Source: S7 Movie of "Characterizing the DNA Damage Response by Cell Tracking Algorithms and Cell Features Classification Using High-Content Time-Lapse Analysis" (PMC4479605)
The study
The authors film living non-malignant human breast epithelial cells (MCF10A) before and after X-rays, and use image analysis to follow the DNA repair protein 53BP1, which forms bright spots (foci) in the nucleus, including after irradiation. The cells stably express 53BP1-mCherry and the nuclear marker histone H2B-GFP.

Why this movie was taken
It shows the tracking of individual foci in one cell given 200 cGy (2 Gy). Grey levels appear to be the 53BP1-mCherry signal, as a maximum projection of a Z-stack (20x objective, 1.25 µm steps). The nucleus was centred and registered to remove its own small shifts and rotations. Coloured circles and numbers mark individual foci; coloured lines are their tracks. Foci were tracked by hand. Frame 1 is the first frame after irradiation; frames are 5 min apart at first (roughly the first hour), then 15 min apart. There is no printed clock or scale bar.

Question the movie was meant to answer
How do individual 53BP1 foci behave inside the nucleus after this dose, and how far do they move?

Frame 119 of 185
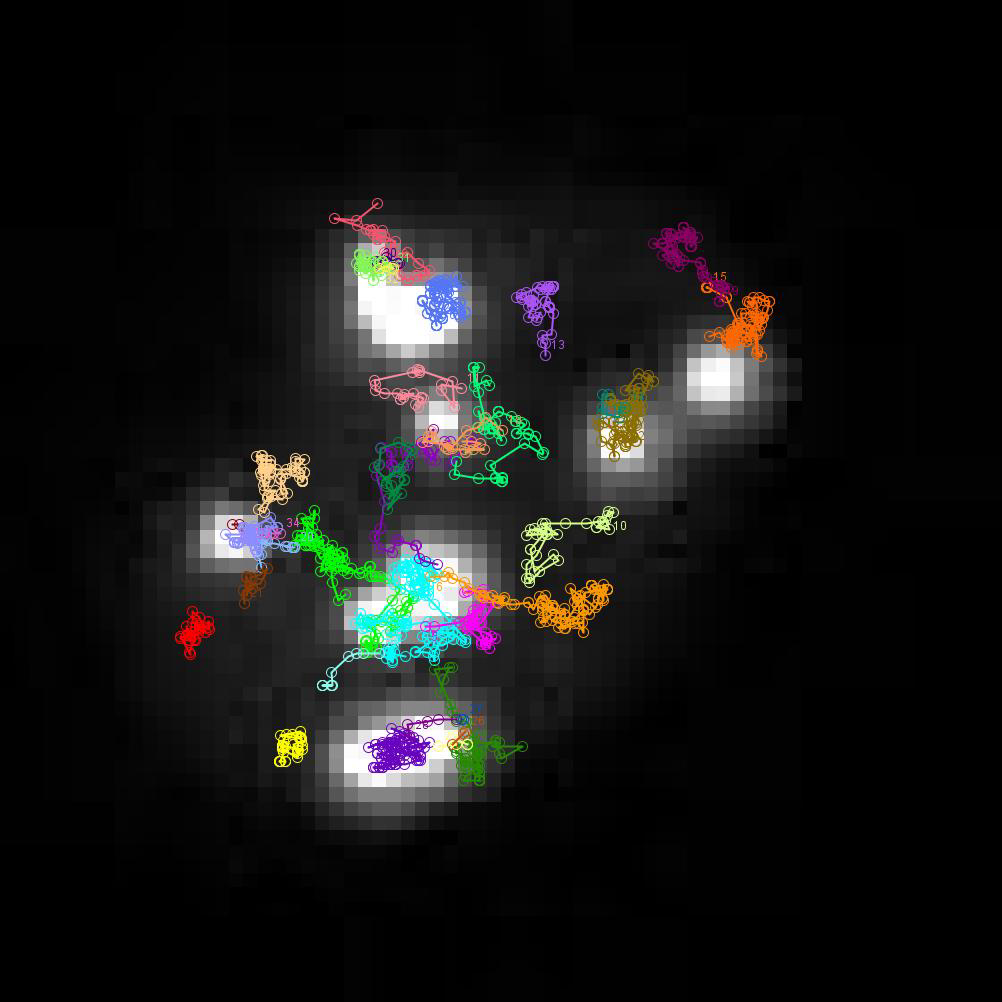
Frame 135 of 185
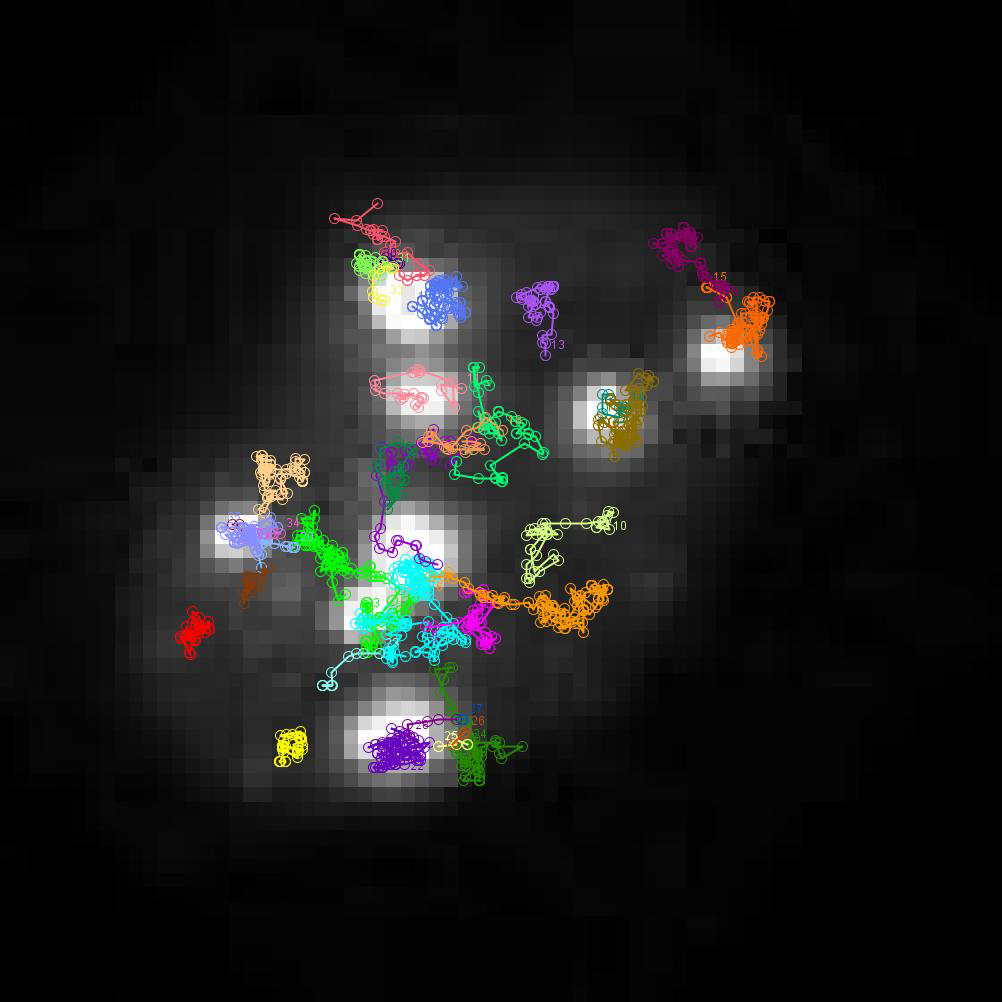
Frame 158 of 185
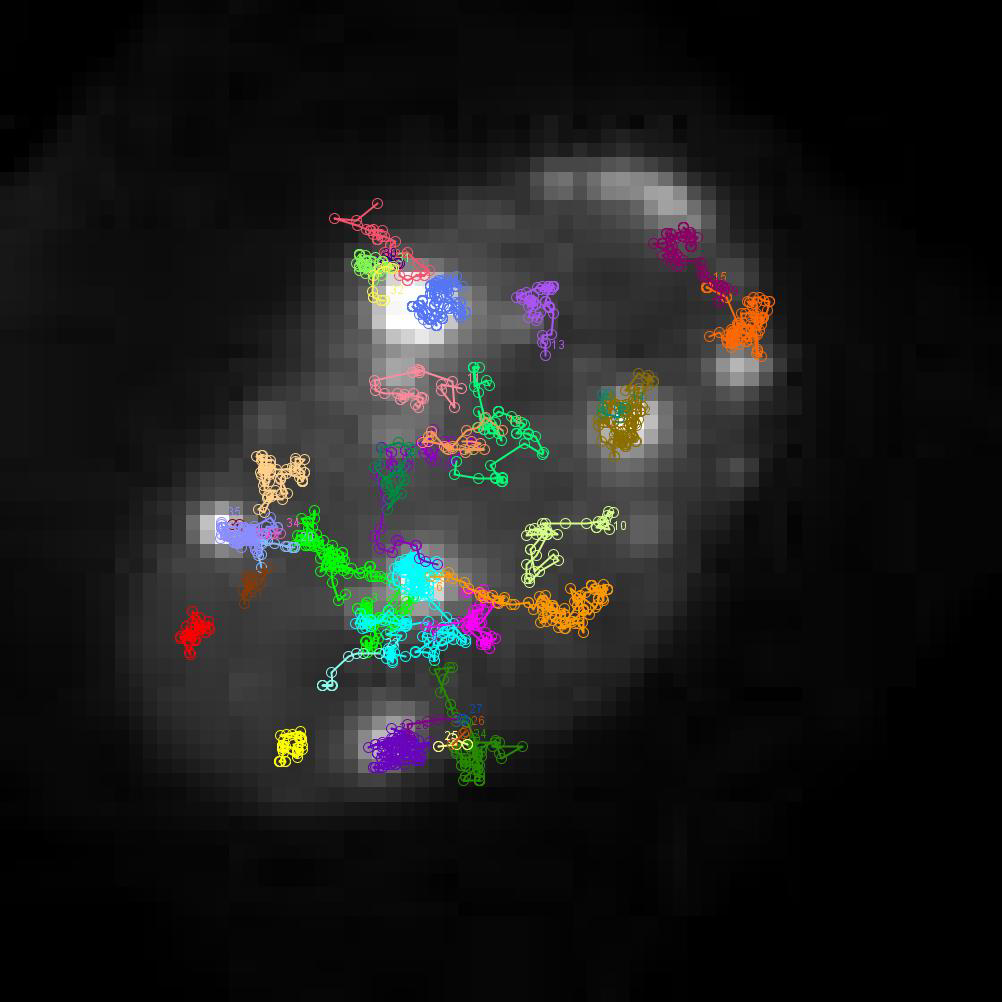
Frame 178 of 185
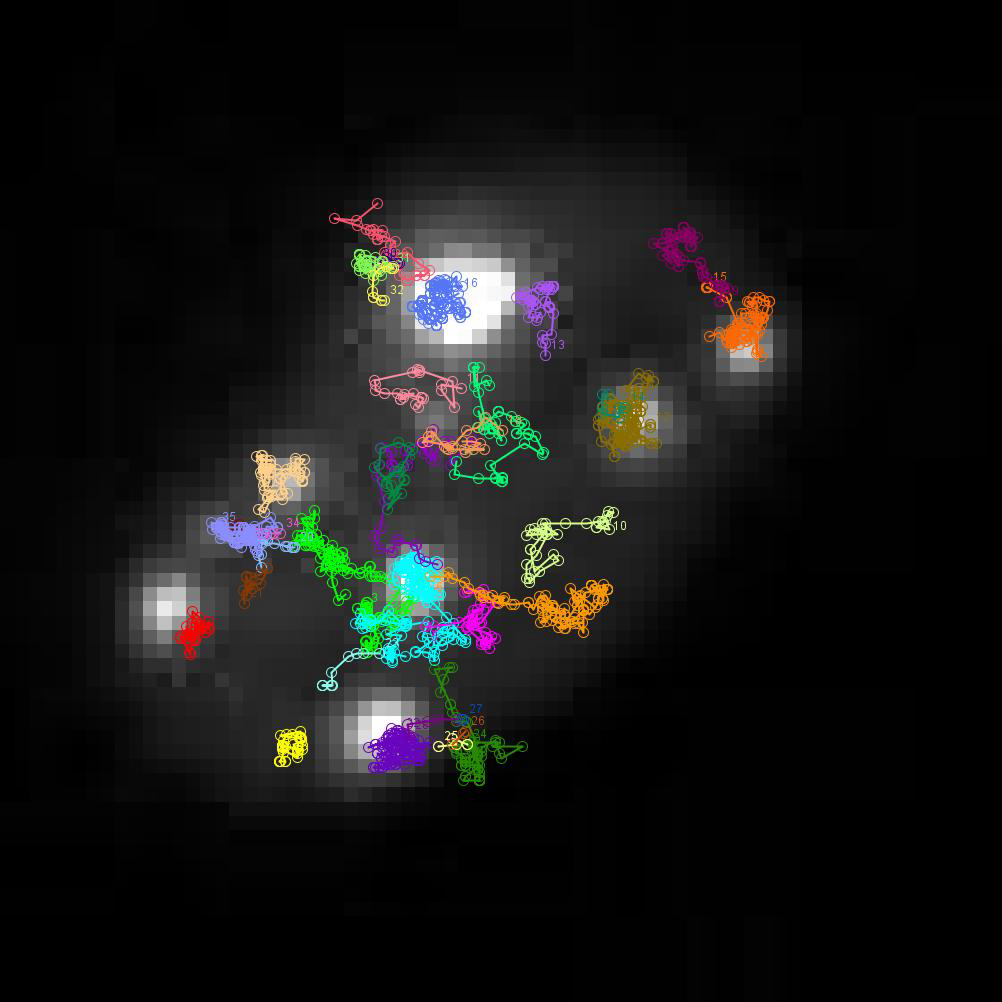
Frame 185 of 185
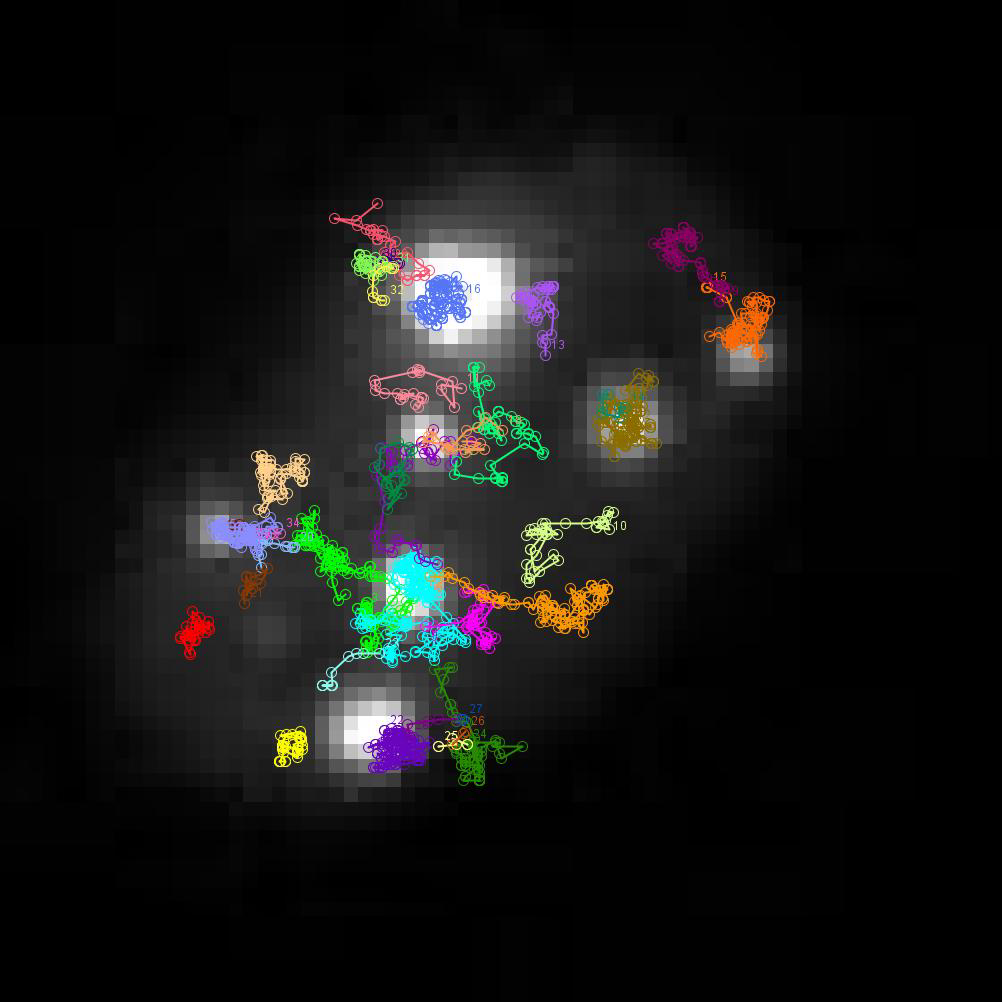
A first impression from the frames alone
Nearly all long-lived 53BP1 domains empty into the nucleoplasm and later refill almost in place. Seen: between about 30 and 39 h the pool brightens while separate domains lose contrast in overlapping time windows. By about 42 h the pool is dimmer and 12, 22/24, 4/6 and the neighbour of 15 are brighter again near their old positions. Small sharp spots seen at the low point argue against simple defocus. Known from other cells: 53BP1 bodies dissolve in early to mid S phase and replicated chromatin recruits 53BP1 poorly. Inference: independent repair events should neither act together nor reverse, so a nucleus-wide control of 53BP1 binding is more likely. Late S-phase entry with unresolved damage is one candidate; a fall and return of ATM/RNF168 signalling is another.

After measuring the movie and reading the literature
Repair spots empty together, then partly refill
In one cell filmed after X-rays, six of seven large clusters of the repair protein 53BP1 lost at least three quarters of their signal to the rest of the nucleus by about 38 to 40 hours and then partly regained it, but only three had nearly vanished and the cause was not tested.

Two tests come first because they could not be run: cell-cycle stage (no PCNA, FUCCI or H2B-GFP in this movie) and repetition (none of five other movies opened reaches 31 h). The cause is therefore untested and everything here concerns one nucleus.

What is seen is strong. After 2 Gy this nucleus settles into seven large 53BP1 clusters. I rebuilt the native grid, masked the coloured tracks and measured pool, clusters and total. From 28.5 to 38.4 h the pool rises from 29 to 49 grey levels while signal above it falls from 46.8k to 14.0k, with total near 100k. By 44.5 h the pool is 33 and cluster signal is 62% of its former value. Protein appears to leave the clusters, stay in the nucleus and partly rebind. Early clipping makes the loss a lower bound and the balance approximate; total drifts down slightly.

Scaling and defocus are poor explanations. Total would not hold if each frame were rescaled, and a blur strong enough to imitate the loss softens the nuclear edge, which in fact stays sharp.

The reader's wording is too strong. Six of seven clusters lose 77-95% and all six rise again, but only three nearly vanish, and only three regain at least half. Right, centre and bottom keep 17-23%, so their refilling is regrowth of a remnant. Left returns amid new spots. Top-mid is the one clear case of near-emptying and return in place. Positions match better than chance (0.7 um, p=0.009), but that test includes remnants and the persistent top cluster. The top cluster is not wholly exempt: its contrast correlates with the others. Half-loss spans four hours.

A wave of small spots peaks at the low point. It favours the nuclear edge until about 39.5 h, then does not, and dimmer clusters may make small spots easier to detect.

Ordered unloading over hours plus new spots suits a delayed S phase, in which large 53BP1 bodies are known to dissolve and replicated chromatin recruits 53BP1 poorly. The paper's arrest of about 40 h allows it. Against it, nuclear area does not grow and refilling is unexplained. I give it 45%; a signalling dip, new damage and aborted mitosis remain open.

The paper does not describe the event: Fig 9, which uses this cell, ends by 6 h, and Fig 3 at about 24 h. Dissolution is known; what is left as possibly new, after a limited search, is partial refilling without division.

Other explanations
1. Nucleus-wide fall and return of ATM/RNF168 signalling in an arrested cell, about 20%. For: shared window, reversal, cluster contrasts correlate 0.57-0.91, including the top one. Against: half-loss spread over 4 h, one cluster largely spared, new spots form meanwhile. Untested.

2. Separate repair events followed by new damage or merging of new spots, about 15%. For: left returns amid nearby spots, far-right beside edge spots. Against: shared window and return of top-mid in place. Untested without gammaH2AX.

3. Aborted entry into mitosis, about 12%. For: 53BP1 is kept off damage in mitosis and restored in G1 (abstract). Against: loss over several hours, no rounding or division. Untested.

4. Focus loss, about 3%. For: blur (sigma 4 px) also keeps total near constant and lifts pool to 42. Against: that blur lowers edge slope from 0.17 to 0.14, low-point image 0.19; top cluster and small spots stay sharp. H2B-GFP or raw stacks not available.

5. Display scaling, under 3%. For: every frame reaches about 255 with clipping. Against: clipped count 9-66, total CV 5%, focus-to-pool contrast collapses.

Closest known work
Nearest opened: PMC7601121 (review, passages). Same: large 53BP1 bodies decline in early/mid S and dissolve in late S, meeting replication markers first (citing Spies et al., not opened). Differs: under-replicated DNA, known cycle stage, no refilling in the passages read. Left as new: partial refilling of radiation-induced clusters in one undivided nucleus.

PMC8046418 (abstract; opened for keywords): damaged replicated chromatin recruits 53BP1 poorly. Differs: high-throughput microscopy with single-cell normalisation, no tracked loss and return found.

PMC6251881 (opened, passages): live 53BP1 foci with cycle reporters after 4 Gy; arrest released as foci are repaired. Differs: mouse cells, 53BP1 fragment, no refill in passages read.

PMC12268688 (opened, passages): long-lived 53BP1 bodies after radiation favour Cdt1-positive cells. Differs: no refill in passages read.

PMC6751209 (abstract only): 53BP1 held off damage in mitosis, restored in G1. Differs: no mitosis seen here.

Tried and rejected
Display scaling: rejected. Defocus: blur simulation fails on edge slope and spared cluster. Bleaching: cannot explain pool rise or recovery. Strict simultaneity: rejected. Complete emptying of nearly all clusters: rejected, 3 of 7. Small spots staying at the edge throughout: rejected after about 40 h. Focal versus non-focal correlation (-0.89) not used as evidence, since one is computed from the other. Nuclear growth: none with a pool-scaled mask; a fixed threshold gives an apparent rise to 1,856 px that follows pool brightness. First script to load S8 failed and was rerun. Not run: position test on nearly emptied clusters only; gain check on raw data; repeat in other nuclei.

